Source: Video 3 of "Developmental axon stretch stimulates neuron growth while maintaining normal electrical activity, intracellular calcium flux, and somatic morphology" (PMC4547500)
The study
The authors grow dissociated embryonic (E16) rat dorsal root ganglion neurons in a bioreactor. Cell bodies sit on a glass coverslip; axons bridge to a movable Aclar film, which a stepper motor pulls away to stretch them. The authors ask whether stretch that promotes growth resembles injury, using patch clamp, calcium imaging and cell-body morphology.

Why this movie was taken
It belongs to the patch-clamp experiments. Axons were first stretch-grown to about 1 mm and rested, then stretched in small steps about every 10 s. The standard routine ends at 18% strain; in one culture it was repeated, reaching 52% applied strain. This movie shows cultures after that larger stretch. Greyscale transmitted-light view, no fluorescent marker. The first and last frames show different regions, so the field probably moves across the culture; whether any stretching happens during the movie is not stated. No clock, frame interval or scale bar is given.

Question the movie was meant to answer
What do the bridging axons look like after stretch well beyond the standard routine?

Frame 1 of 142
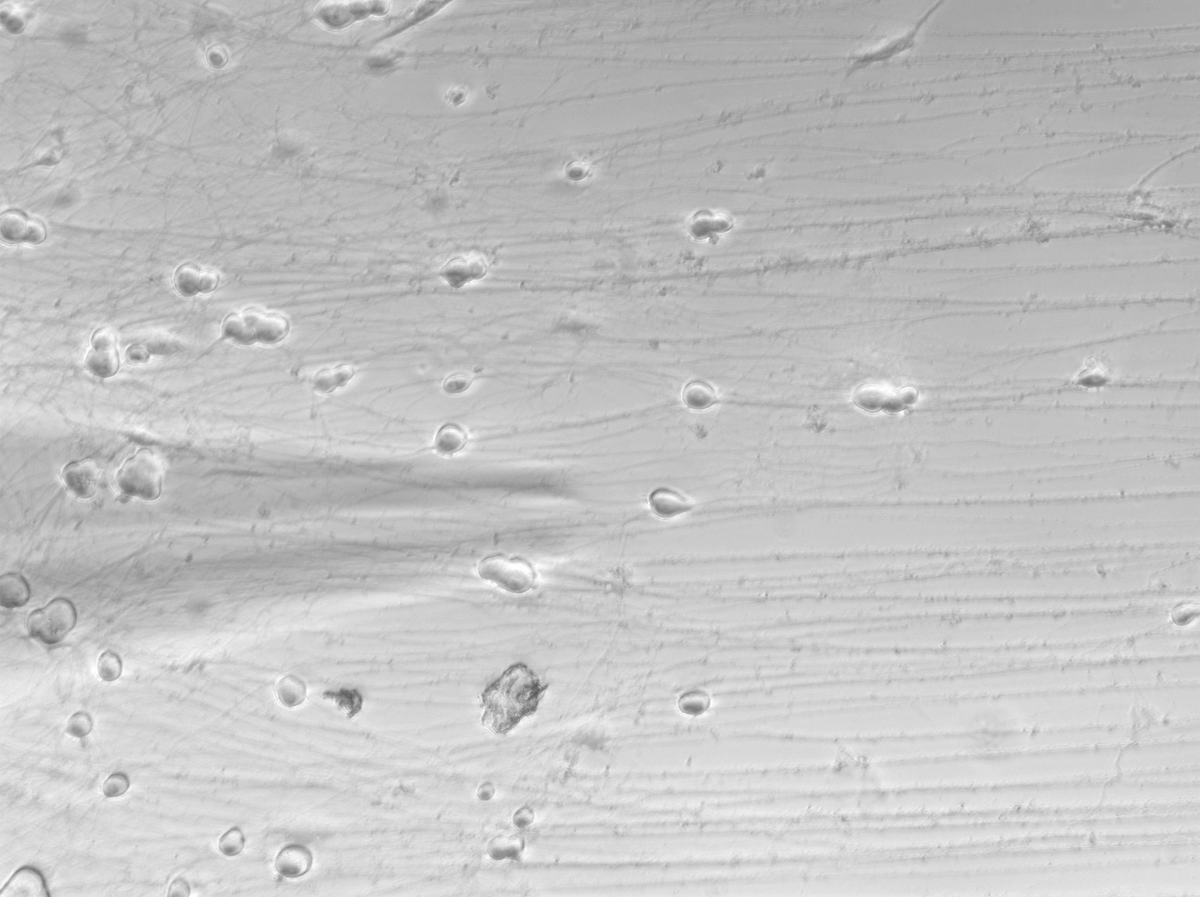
These embryonic rat sensory neurons span two supports, with cell bodies on glass and axons crossing to a film that can be towed away. DRG axons carry tension along an actin-spectrin cortex and a core of microtubules and neurofilaments. In slow stretch-growth, new membrane and cytoskeleton are added to the lengthening shaft, whereas a pull that outruns this supply must be absorbed elastically or by slippage and damage. The experiment asks which outcome follows a 52% applied strain; in other axon-injury models, overload leaves undulations, swellings or disconnection (for fast-stretched DRG axons, PMC10090399).

Here the axons are already ordered by tension: a criss-crossed neurite mesh among the rounded, bright-edged cell bodies gives way to long, nearly parallel axons and bundles, so the mesh is probably the coverslip side and the parallel axons lead toward the towed film. Most shafts run unbroken across the field, without obvious retraction bulbs or rows of large beads. A few bend gently, which could be slack or simply their route. Fine granules dot many shafts and may be small varicosities, side protrusions or adhering debris. A few spindle-shaped cells, probably Schwann cells or fibroblasts, lie among them. One rough, dark-rimmed body about twice as wide as a single cell body is probably a dead cell or clump of cells, or debris. Without a pre-stretch view, none of this can be assigned to the stretch.

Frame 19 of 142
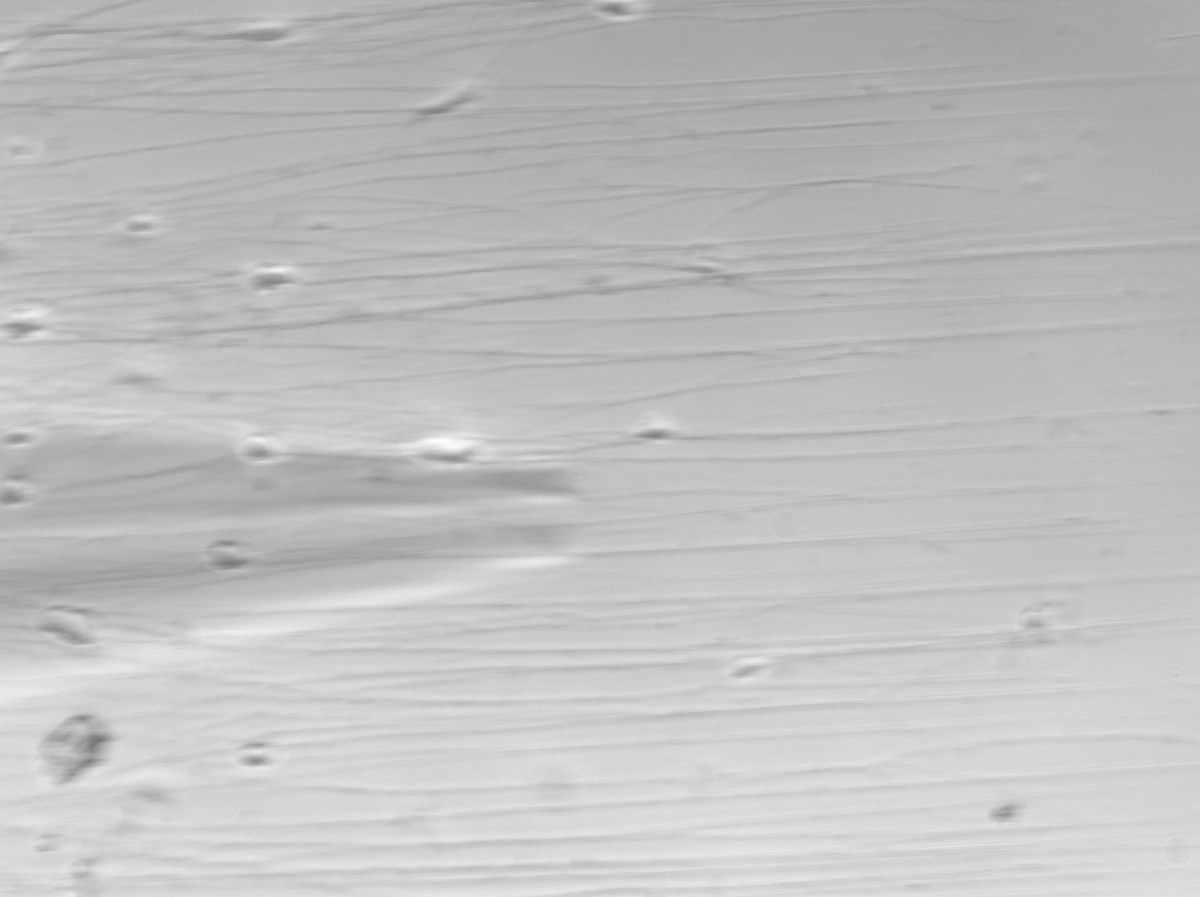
The axons hold their shape while the view travels along them, so this interval shows no new stretch. The culture stays still at first, then cell bodies, the spindle cells and the rough, probably dead body shift together with their mutual spacing unchanged. Towing the film would instead separate cells along the axons. The tapered shadow stays fixed as the cells slide past it, so it is probably an out-of-focus patch pipette and not part of the culture.

Farther from the mesh, cell bodies become sparse and axons run nearly parallel, some as thicker bundles, as expected for shafts gathered along a shared line of tension. Many can be followed far across the newly exposed region with no evident gaps or retraction bulbs, which argues against widespread disconnection here. A few still curve or cross obliquely, so not every shaft is taut along the pull axis. Motion blur hides the fine granules, so their apparent loss cannot be read as axons becoming smoother, and small swellings could be missed.

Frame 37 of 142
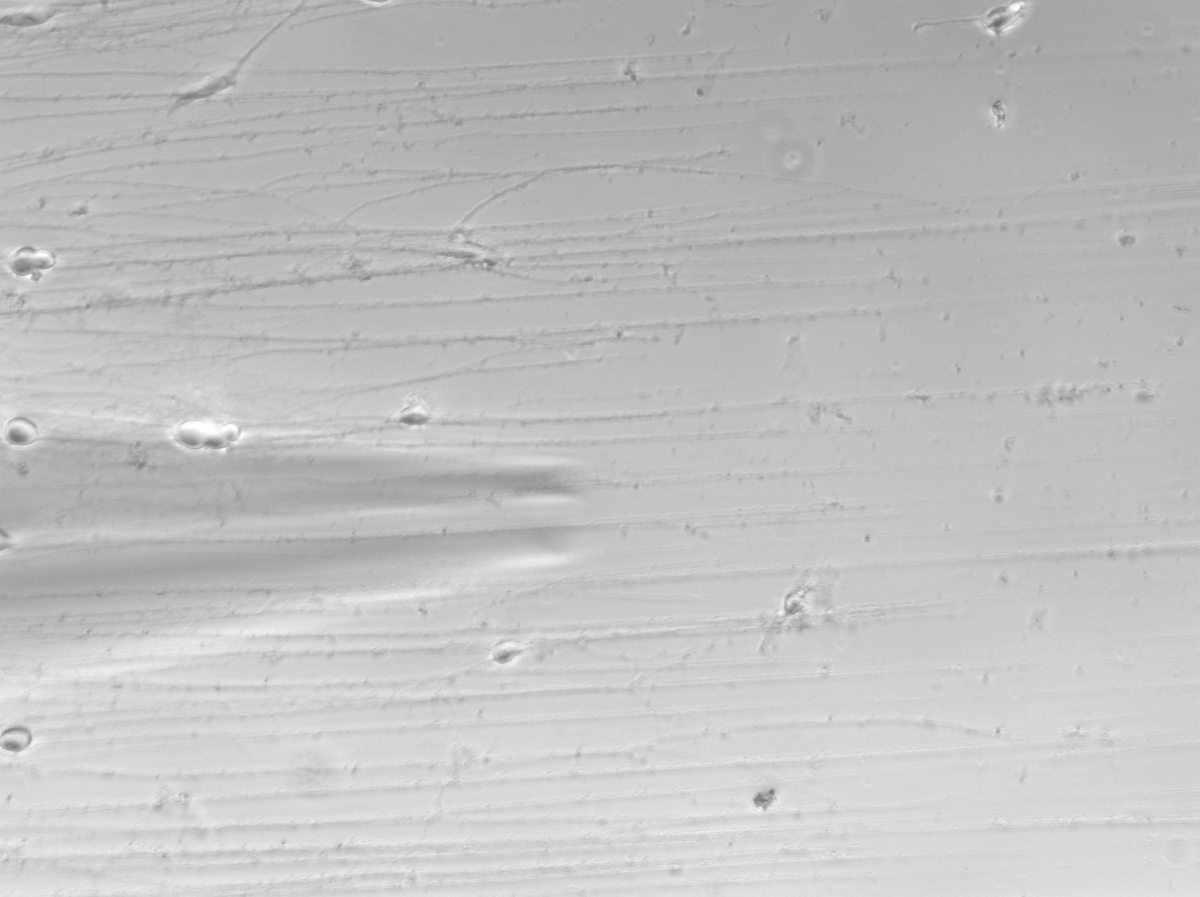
The axons do not lengthen in this interval. Cell bodies, the spindle cell and debris all shift by the same amount as the view moves on toward the film, so the shafts are carried across unstrained. During a pause their granules return in sharp focus and do not visibly change. Similar specks lie on bare substrate between axons, so many are probably debris or small side protrusions rather than injury swellings, although a few coarser clumps on shafts remain ambiguous.

Several neuronal cell bodies keep smooth, refractile outlines, and one tapers into its process, which argues against widespread swelling or collapse in this patch. Farther toward the film, axons blur and fade while nearby particles stay sharp. They are probably rising off the glass to bridge the supports, so fading is not evidence of breakage. Long shafts stay nearly straight, with only a few arcing ones. That fits retained tension, but cannot separate elastic recovery from growth.

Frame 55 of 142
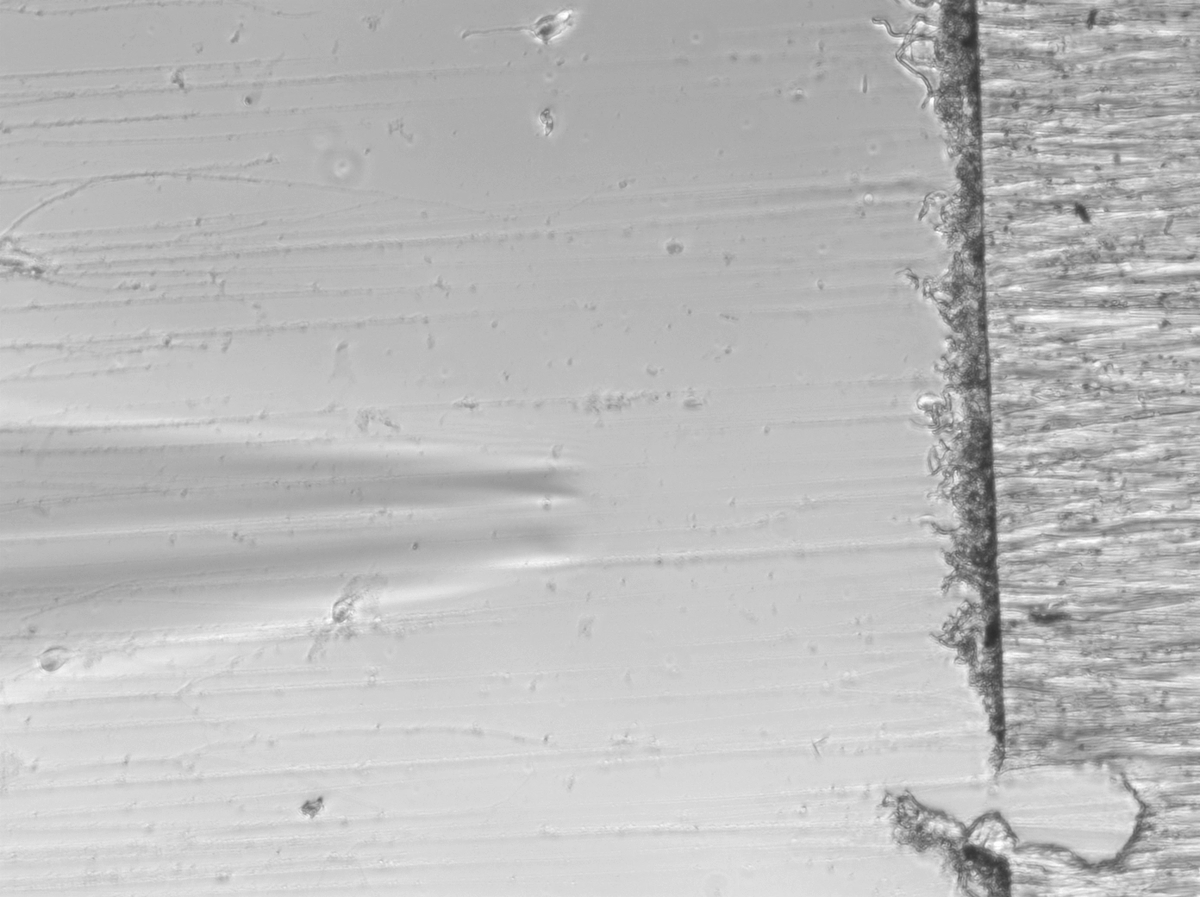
The bridging axons still connect toward what is probably the towed film: its edge has come into view, and several bundles can be followed to it. It stays a fixed distance from the specks on the substrate as the field moves, so the film was not towed in this interval and the axons gained no length. This supports the earlier guess that the parallel axons lead to the film.

Near the edge the axons stay nearly straight, with no bulbs or gaps I can resolve, but many are faint and the thicker bundles blur, so rupture of fine axons could be missed. Beyond the edge lies a dense, aligned texture, probably packed axons, perhaps with film-surface grain. Its greater density therefore does not show that axons were lost from the bridge.

Curled, ragged strands fringe the edge. They could be recoiled broken neurites, or matrix and debris. A curled tear lower down shows local detachment of the mat or film, of unknown timing.

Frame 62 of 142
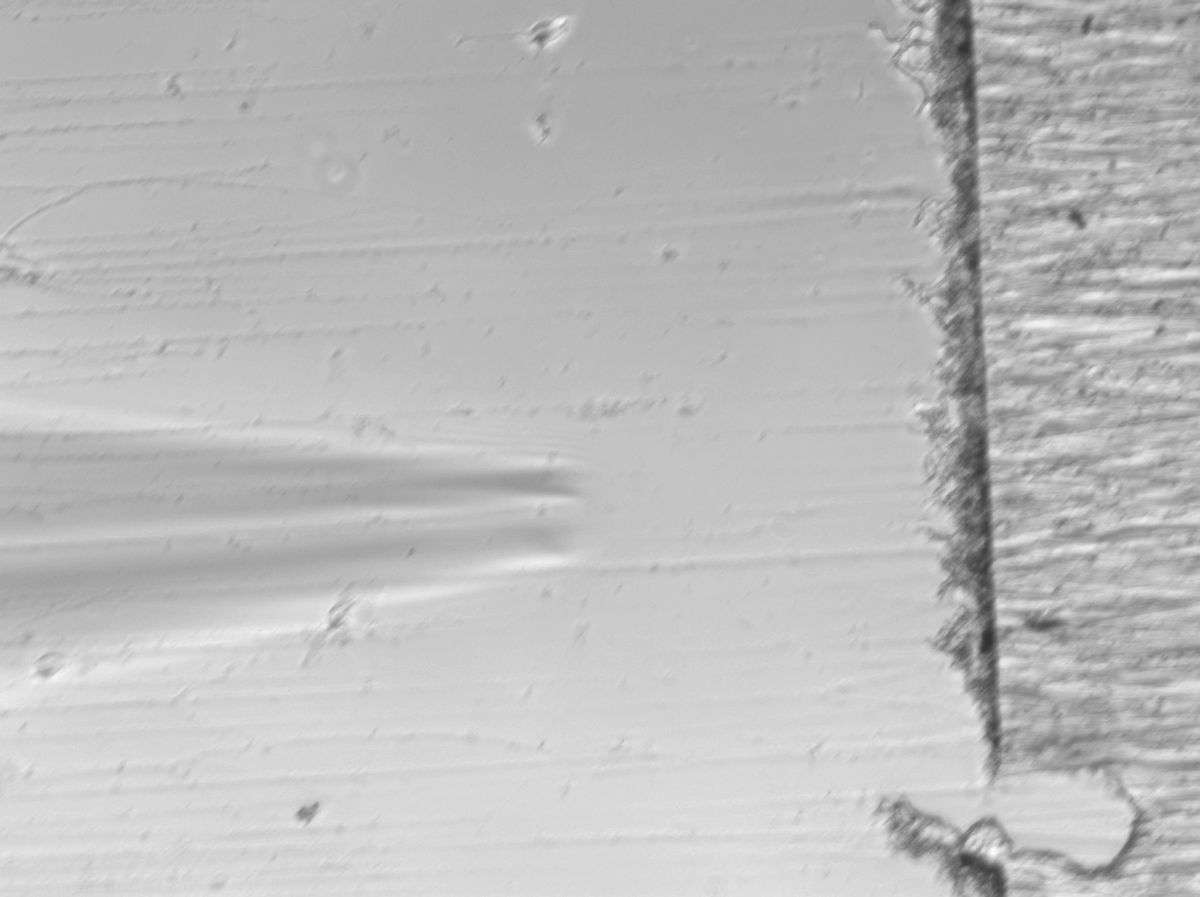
The axons hold steady between the two supports, with no sign of ongoing failure. While the view rests, the bundles that reach the film edge keep their course. The curled strands along that edge neither retract nor uncurl, and the torn patch does not widen. A shaft that snapped under tension would probably recoil from the break, and none does, so any breakage here most likely predates this interval. With no clock, slow degeneration or slow growth would not show.

At the end, the film edge, the substrate specks and the tear all shift together by the same small amount, so the view has begun moving again and the axons have not been towed. The blur this brings softens the finest shafts, and their fading is not axon loss. Faint lines appear to continue through the torn patch, so some axons may still cross it, and the tear by itself does not prove that the bridge is cut there.

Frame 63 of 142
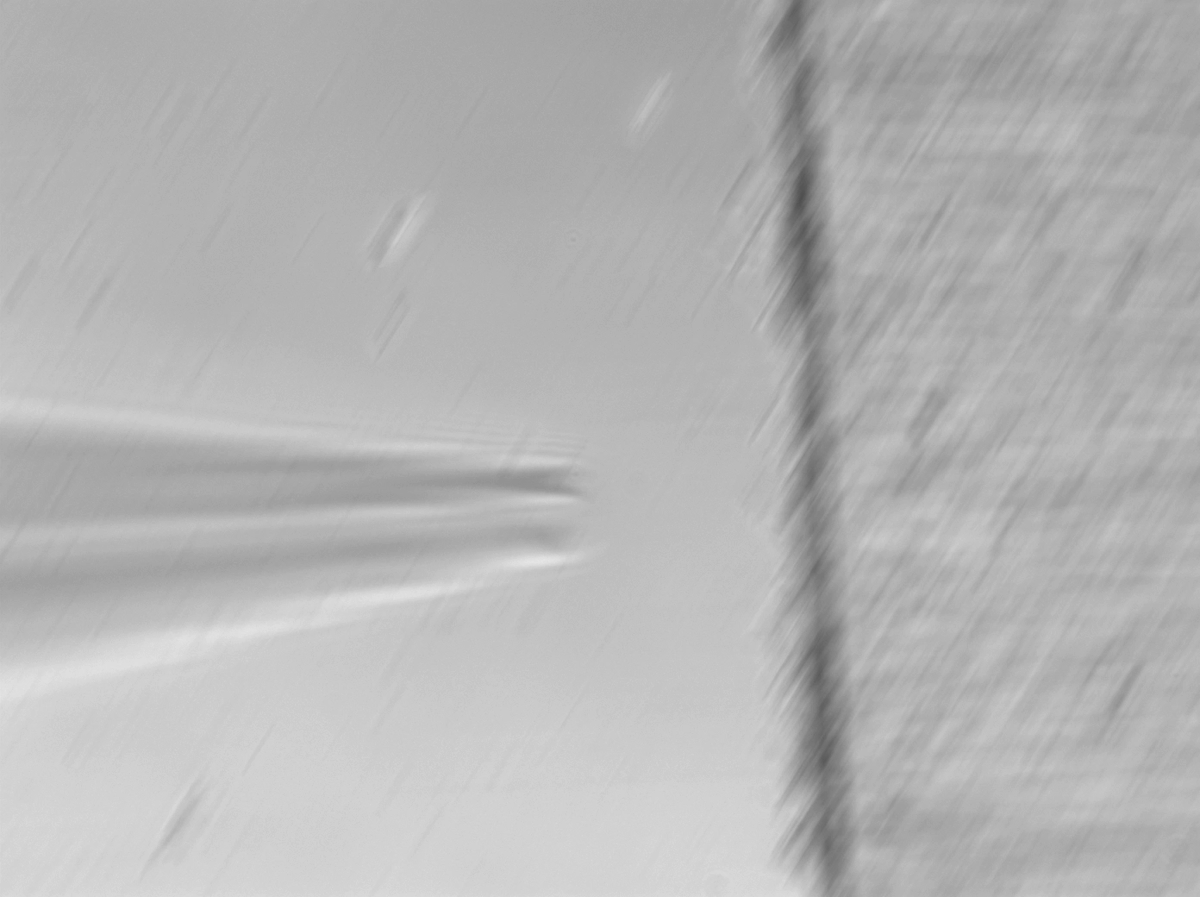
The axons are being carried across the field without strain. Debris on the bridge side and dark specks beyond the film edge shift by about the same amount in the same oblique direction, so the two supports keep their spacing. A tow would have moved the film away from the glass, so this interval adds no load to the axons and tests neither growth nor failure.

The bridging shafts become almost invisible because the movement smears across their length and erases thin, low-contrast lines. Their disappearance within one frame is therefore not axon rupture, while the oblique streaks are smeared particles, not reoriented neurites. The broad lengthwise banding beyond the edge survives faintly, consistent with the aligned mat still being in place. The torn patch has been carried out of view rather than closing. Whether axons bridge this newly exposed stretch of edge cannot be judged until the view settles.

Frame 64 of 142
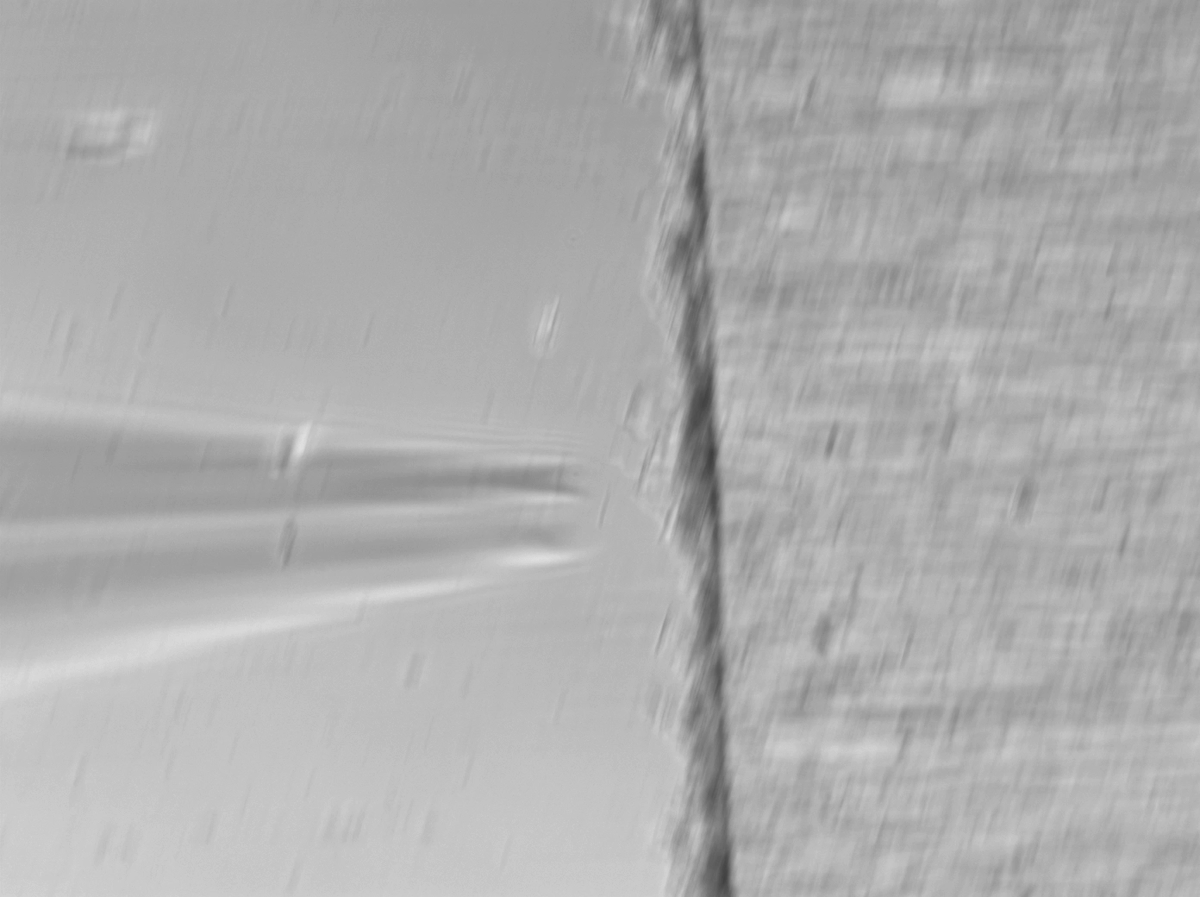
The axons still take on no new strain: debris on the bridge side and dark specks on the film side shift by the same distance in the same direction, and the film edge moves with them. The gap the axons span is therefore unchanged, and the culture is only being carried along the edge.

The smear is now shorter and runs more nearly along the edge, so the texture beyond it sharpens into fine lengthwise striations. They follow the axis of the bridge, as expected if axons continue onto the film in an aligned mat, though film grain could add to them. The edge itself now separates into a smooth, straight border and a ragged fringe on the bridge side. That fringe is probably neurites, matrix or debris caught at the lip. Part of it is the same looped strand seen while the view rested, so that part is not fresh recoil; the newly exposed part has no earlier clear view and cannot be dated. Only faint hints of shafts cross the gap, too blurred to show whether this part of the bridge is intact or depleted.

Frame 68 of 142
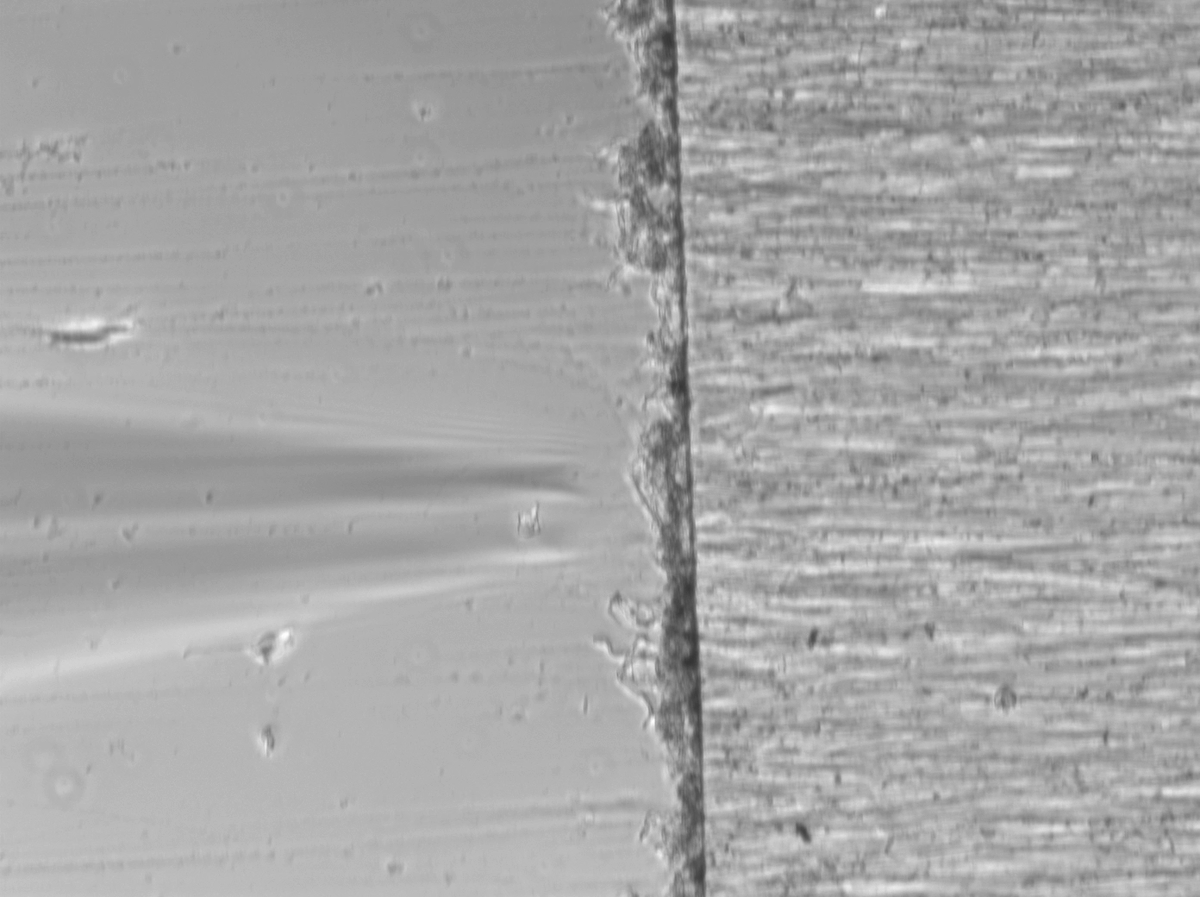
The axons in this part of the bridge still span toward the film. As the movement slows, faint shafts return along the edge, most clearly in two groups separated by a stretch where few can be resolved, partly because the pipette shadow covers it. Cells, debris and film-side specks shift equally, so the axons reappear through restored sharpness and have not grown or been pulled.

Several shafts now carry rows of small dark granules. These could be mild varicosities, where cargo gathers or the axon swells under strain, or adhering debris. None forms a large bulb, and the rows continue past the granules, so this is not evidence of disconnection. Some shafts curve on approach to the edge, perhaps converging on shared attachment sites.

Beyond the dark lip, the striations sharpen into gently wavering, granular lines, which probably include many axons. However, no single shaft can be traced across the lip, and surface texture may contribute. The ragged fringe keeps its shape, showing no fresh recoil.

